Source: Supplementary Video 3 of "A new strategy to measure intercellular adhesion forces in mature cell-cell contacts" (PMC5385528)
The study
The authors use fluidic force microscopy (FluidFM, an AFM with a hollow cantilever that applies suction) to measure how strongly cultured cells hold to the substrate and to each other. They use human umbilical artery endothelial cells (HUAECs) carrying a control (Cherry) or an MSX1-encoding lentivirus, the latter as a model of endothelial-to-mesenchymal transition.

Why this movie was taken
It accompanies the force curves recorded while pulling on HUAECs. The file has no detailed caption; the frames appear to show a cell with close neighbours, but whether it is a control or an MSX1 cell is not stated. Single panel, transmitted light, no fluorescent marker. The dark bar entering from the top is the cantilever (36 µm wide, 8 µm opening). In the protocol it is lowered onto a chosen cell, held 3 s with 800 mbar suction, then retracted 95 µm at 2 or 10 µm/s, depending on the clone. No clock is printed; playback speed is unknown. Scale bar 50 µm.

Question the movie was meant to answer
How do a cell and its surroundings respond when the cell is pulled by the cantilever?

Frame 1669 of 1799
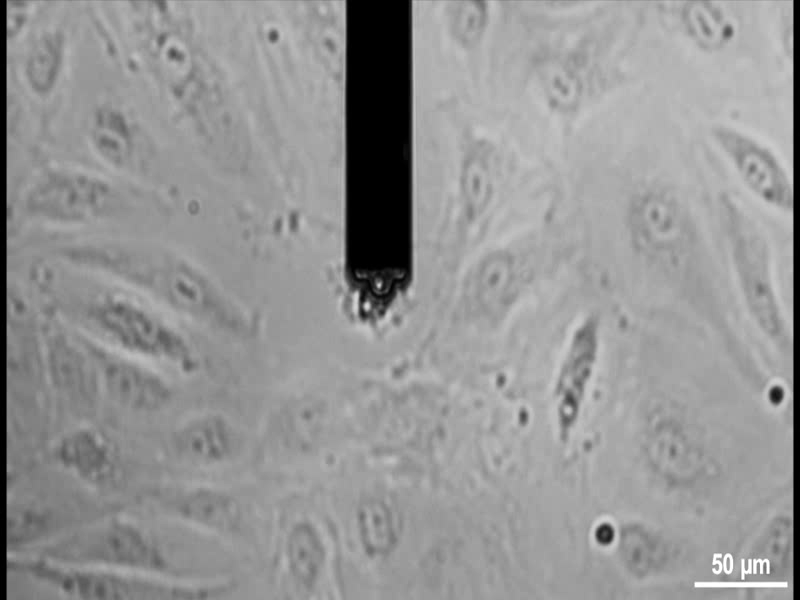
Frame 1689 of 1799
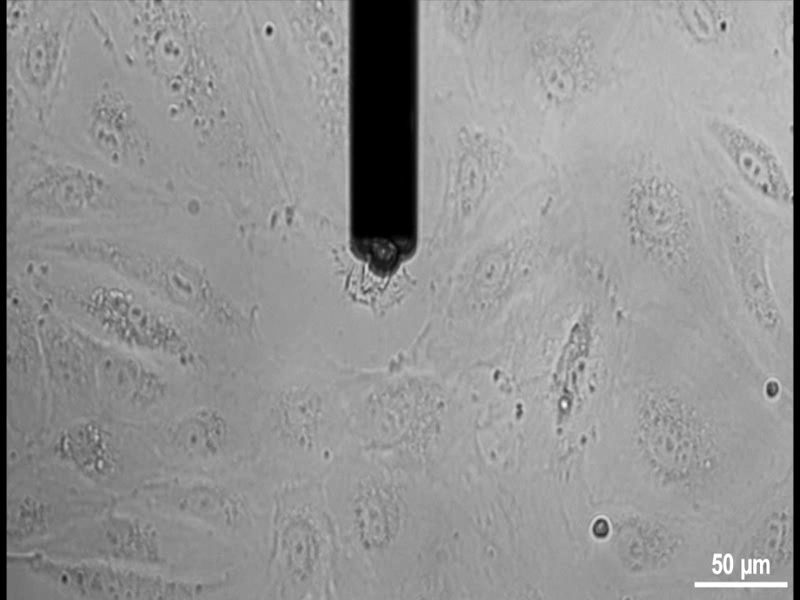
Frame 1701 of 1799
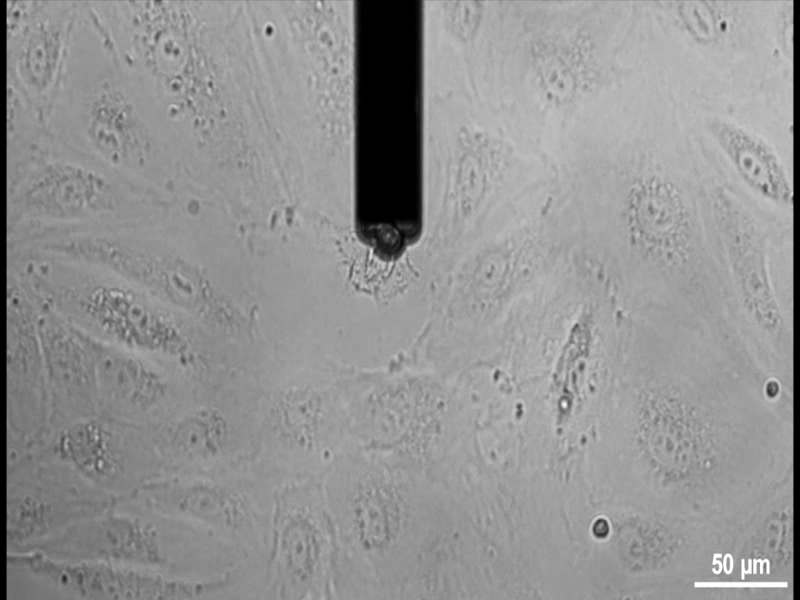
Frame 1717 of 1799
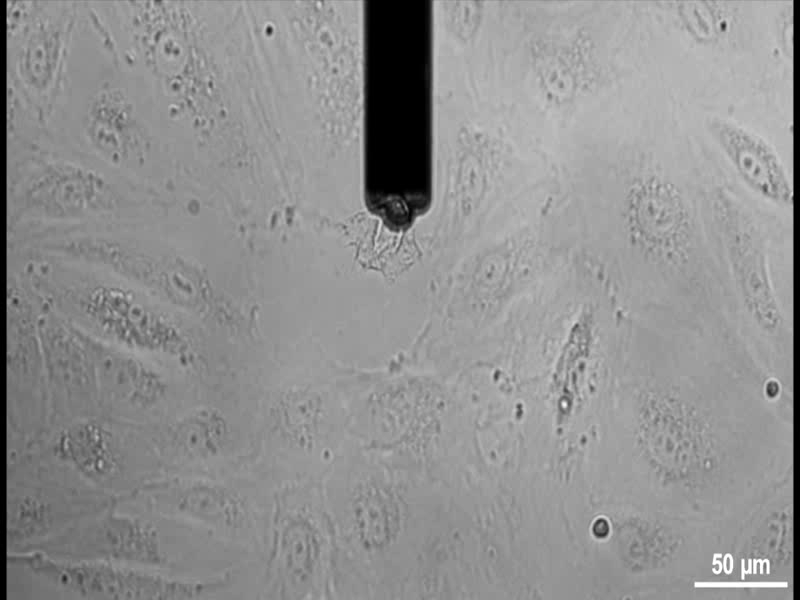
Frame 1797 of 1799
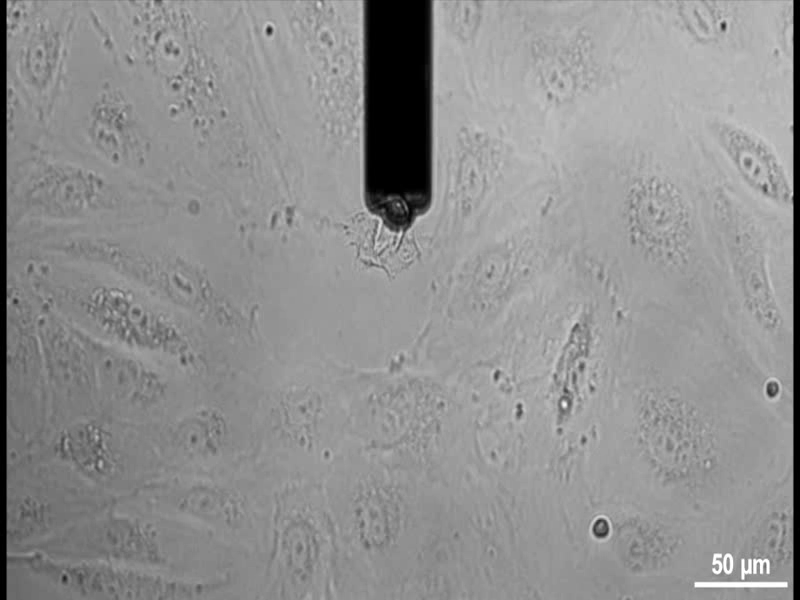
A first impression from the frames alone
The detached cell's compact fringe becomes a splayed veil at sheet level after the probe descends, and may have touched the substrate again. Before descent the fringe is a short, dark tuft that had been drawing in. By frame 1689 it is a broad, ribbed, scalloped veil that is sharp together with the sheet, while the tip is soft as it was when parked above the layer in frames 1-397. The veil therefore probably hangs from the raised tip down to the sheet. It lengthens as the probe moves sideways and barely shortens once the probe stops. Elastic stretch from fluid drag should relax, so light contact, friction or early re-adhesion of the lifted margin to matrix could be holding it out. Lasting unfolding of the cortex is the other main reading, and refocusing alone could explain part of the apparent splay.

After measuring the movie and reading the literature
Lifted cell's skirt lags the moving probe
A blood-vessel cell pulled off its layer by a suction probe trails a ragged skirt that looks splayed at least partly because the microscope is refocused, and when the probe then moves sideways the skirt falls 5-14 µm behind with little spring-back in the clip, but whether it touches the surface cannot be told.

The test that would settle this, a z-stack or the same sideways move at full height, cannot be run on the movie. Contact is therefore neither shown nor excluded.

When this one control endothelial cell is pulled from its layer, a ragged skirt hangs from the probe. The first reader saw it change from a compact tuft to a ribbed veil and suggested contact or re-adhesion. The change is visible, but focus changes with it. In frames 1633-1675 the sharpness of sheet and cantilever retraces the retraction curve, as expected when the piezo stage returns to its starting gap of 45 µm. In 1675-1681 focus drops from tip to sheet, and the tip becomes as soft as when parked. Much of the apparent splay fits this. One measurement goes the other way: from 1540 to 1642 the fringe shrank 10% at nearly constant focus, so some later re-expansion may be real.

The late lengthening is real. As the probe moved about 61 px (35 µm) sideways, 4 of 4 tracked skirt features fell behind by 5-14 µm, while sheet and focus stayed steady. After the stop, two features recovered under 2 of 14 px and two recovered none. The same kind of lag occurs in two other HUAEC movies, one cell each: the movie 1 skirt, with no net recoil, and a particle trailing the MSX1 cell of movie 4, with slow partial recoil. The L929 movie was not tracked, so it is no tested control.

What pulls the skirt back is untested. Firm re-adhesion is unlikely: 0 of 4 features was pinned and all moved from the first step. I favour passive stretch of a soft, slowly recovering margin. Against this, the lag is not parallel to travel, and my estimate of water drag is only tens of piconewtons, assuming near real-time playback. Sliding friction with the matrix therefore remains open. Being sharp with the sheet is weak evidence for it, since sharpness halves only about 25 µm out. The clip ends 80 frames after the stop and has no clock, so no relaxation time can be given.

The parts of the paper I read, Figs 1 and 4 and the supplement text do not describe the skirt. The nearest paper, a FluidFM protocol, already advises moving the probe sideways to find anchoring points. What is left as new is a measured lag in three HUAEC cells: a modest case of a known kind.

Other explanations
Sliding contact or friction with the matrix (about 25%, not excluded). For: lag grows with travel, little recoil in the main movie and movie 1, margin in focus with the sheet. Against: no arrest or slip, 0 of 4 features pinned, lag from the first step rather than stick-then-slide, tip about 45 µm up. Untested: height of the margin.
Firm re-adhesion (about 4%). Against: margin features cross 20-29 µm of stationary sheet with none anchored.
Refocusing alone for the late lengthening: rejected; sheet sharpness 9.4-10 and edge 36-39 from 1681 to 1717 while the lag grows.
Fast elastic stretch: disfavoured by the persisting lag in the main movie and movie 1; slow viscoelastic recovery is compatible, and movie 4 shows it.
Lasting or active cortex unfolding: not separable here. The lag grows while the probe moves and stops when it stops, which favours a passive cause.

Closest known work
Nearest: PMC12996985 (opened), a FluidFM protocol; after detachment the user moves laterally and looks for anchoring points of the lifted cell. Same: sideways movement exposes residual attachment. Left as new: the measured lag of the skirt and its recoil.
PMC10103301 (opened): residual substrate deformation after FluidFM force returns to zero. Differs: isolated HeLa cells, contact not yet lost, no return step.
PMC10165398 (opened): HeLa cells detached by enzyme round up with retraction fibres and slipping adhesions. Differs: enzymatic, no pulling.
PMC5385528 (opened): source paper; skirt not described in what was read.
PMC3656870 (search abstract only): tethers coupled to viscous membrane elements; a lead, not a test.

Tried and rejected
Bottom extent by threshold saturates at the window edge (71 px), dropped; a check gave no output. Bead centroid test for oblique-light shift hit its window, unusable. 'leftfan' and patches near x 342-366, y 251-283 followed the cantilever edge, not used. Movie 1 spike: first-step match weak (0.59); its lag falls 17.8 to 16.8 px in x after the stop while the arc's grows 6.2 to 7.2, so no net recoil. Movie 4: particle y lag recovers 2.8 of 6.5 px but x lag grows about 1 px; the frame jumped 2 px once, tip and particle alike. Through-focus sharpness at 1675, 1678, 1681: veil 24, 50, 55; left dots 3.5, 15, 19; sheet 2.5, 6.6, 9.9. Dots behave like the sheet, ribs seem higher; three positions cannot fix height. No fixed foot found in averaged frames or patch flow. Focus curves were not made for movies 1, 2 and 4.

